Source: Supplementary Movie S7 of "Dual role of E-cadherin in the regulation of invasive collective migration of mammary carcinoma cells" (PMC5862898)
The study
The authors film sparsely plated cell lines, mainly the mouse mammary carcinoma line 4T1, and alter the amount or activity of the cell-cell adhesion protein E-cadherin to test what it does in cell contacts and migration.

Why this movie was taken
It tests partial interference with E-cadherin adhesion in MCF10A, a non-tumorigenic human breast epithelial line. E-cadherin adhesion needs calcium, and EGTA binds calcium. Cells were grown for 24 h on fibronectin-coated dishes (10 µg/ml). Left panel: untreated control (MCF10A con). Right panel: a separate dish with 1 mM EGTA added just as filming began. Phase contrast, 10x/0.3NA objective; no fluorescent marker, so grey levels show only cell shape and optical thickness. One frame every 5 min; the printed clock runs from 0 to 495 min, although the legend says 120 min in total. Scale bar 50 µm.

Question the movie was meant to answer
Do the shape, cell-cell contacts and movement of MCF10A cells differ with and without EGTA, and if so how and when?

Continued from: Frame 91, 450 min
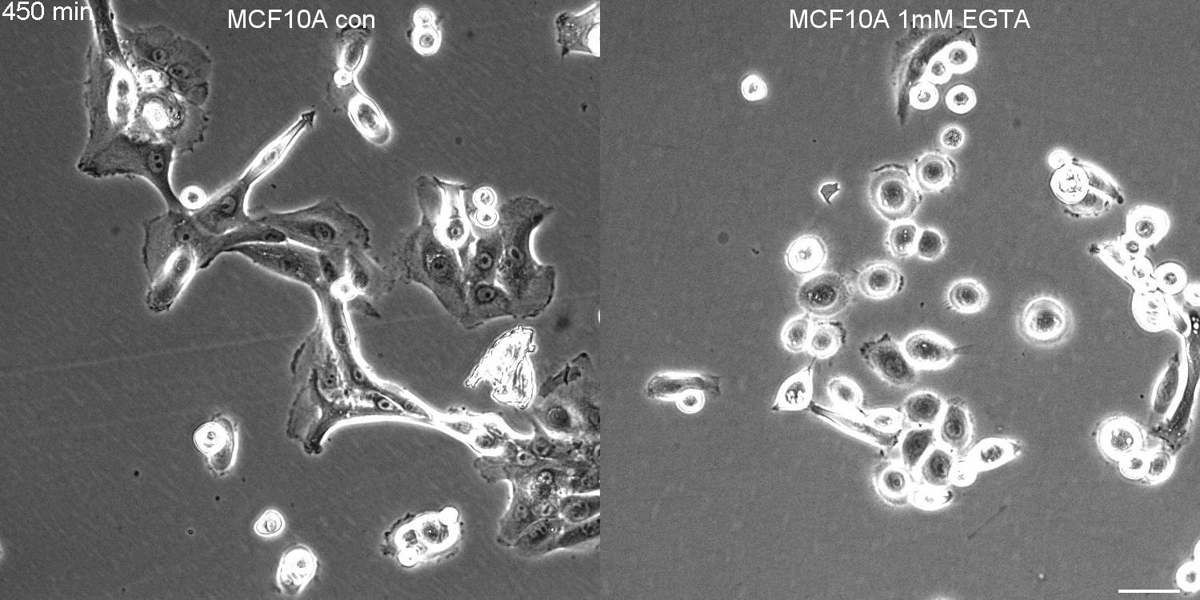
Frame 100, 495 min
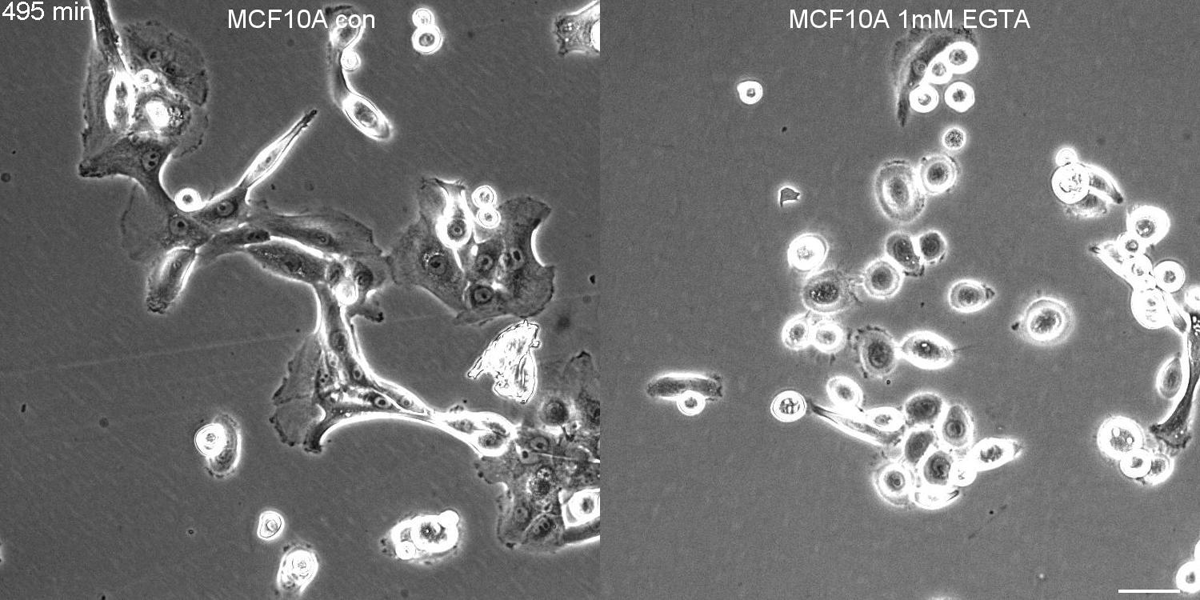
The control cells rebuild a lost link. Where the strand turns, the ruffling apparent daughter crosses the remaining gap, and by about 470 min its lamella meets the advancing lamella of the island whose bridge had snapped; contact persists at 495 min, though phase contrast cannot show a mature junction. In the lower island, a cell draws in from about 470 min and rounds by 490 min, probably entering mitosis, and gaps open around it.

The EGTA-treated cells remain mostly compact and separately outlined. Beside the lower group, a pointed cell retracts its tips and rounds between 470 and 480 min, by contraction or mitotic entry, still touching its neighbour's process. The upper-arc pair stays together as the left cell elongates, and the recent daughters lie close beneath it, while the right-flank cell becomes tapered with a small one-sided protrusion but hardly travels.

Across the movie, control lamellae bridge gaps and restore broad contacts. With EGTA, contacts loosen within minutes and re-form mainly as narrow contacts between compact cells, probably through weakened cadherin bonds, and freed cells rarely migrate persistently. EGTA's direct effects on spreading or contractility cannot be excluded.

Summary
MCF10A cells balance calcium-dependent cadherin adhesion, actomyosin tension and integrin traction on fibronectin. At 0 min both dishes held cohesive, spread islands. With EGTA, cell borders opened within 5 min, and by 10 min a stalk under tension gave way and its cell recoiled, then respread radially. Cadherin bonds probably weakened while existing contraction pulled neighbours apart. Between 35 and 60 min several slits closed, but from 75 to 145 min the island loosened into smaller groups. By 200 min many cells were separate or joined by threads. By 320 min most were compact, though the lower cells had closed into a cluster; brief ruffling, occasional short moves and re-contact continued until 495 min. Three visible divisions, at about 245, 260 and 415 min, show that mitosis continued.

Control cells also pulled, ruffled and divided, and some stretched contacts failed, at about 180, 200, 305-310 and 375-380 min. They stayed mostly in broad strands and sheets, however. A cell that broke off at 200 min crawled back to its strand by 315 min, and after a division at about 420 min an apparent daughter bridged a broken link by about 470 min.

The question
Yes for contacts and shape: EGTA opened contacts within 5 min, and the share of the island that looks thick and bright roughly doubled between 60 and 450 min, while the central control islands ended near their starting value. Movement differs less clearly. EGTA-treated cells made single moves (about 25 µm between 145 and 200 min, about 20 µm between 375 and 450 min); the first of these cells then stayed within a few micrometres for nearly 5 h. One detached control cell moved about 30 µm in 45 min.

The movie therefore answers partly: clearly for contacts, less so for movement and mechanism. It shows one field per dish, with different starting islands, few trackable single cells and no E-cadherin label. EGTA could also affect spreading or contractility through calcium. The paper's companion movie of 4T1 cells supports a reversible, calcium-dependent effect: contacts open within minutes of 1 mM EGTA and broad, spread sheets return within about 30-60 min of fresh medium. MCF10A cells lacking E-cadherin are also more rounded when subconfluent, grip the substrate less and close wounds more slowly, but keep cell contacts [PMC4131020], so rounding without faster migration could come from losing E-cadherin itself. The contact difference already falls within the legend's 120 min.

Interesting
First, the EGTA-treated island closed several slits at 35-60 min before loosening again, although most nuclei hardly moved. Residual cadherin bonding or edge respreading could explain this better than whole-island contraction. I am confident that slits closed but not of the cause. Live E-cadherin and myosin reporters, graded free calcium and E-cadherin-blocking antibody would help separate these.

Second, freed EGTA-treated cells often spread radially or switched their ruffles from side to side, one cell reversing every 10-20 min, with little travel. Losing one-sided contact may remove a polarity cue, although impaired traction or calcium signalling could do the same; the detached control cell moved directionally without contact, so loss of contact alone may not suffice. I am moderately sure of the pattern, from few cells. Tracking, Rac activity imaging and traction force microscopy, with E-cadherin depletion in normal calcium, would test it.

Third, daughters respread in both dishes. Control daughters flattened along a strand by 85 min, narrowed a gap by about 310 min and bridged another by about 470 min. With EGTA, the 260 min daughters flattened within 10 min and packed into the lower cluster, one 245 min daughter flattened while its sister stayed round, and the 415 min pair stayed compact; all kept separate outlines. Respreading thus survives EGTA, while broad joining to neighbours may not. This is tentative, from three divisions in each dish. Labelled nuclei and junctions, many tracked divisions and calcium restoration would test it.

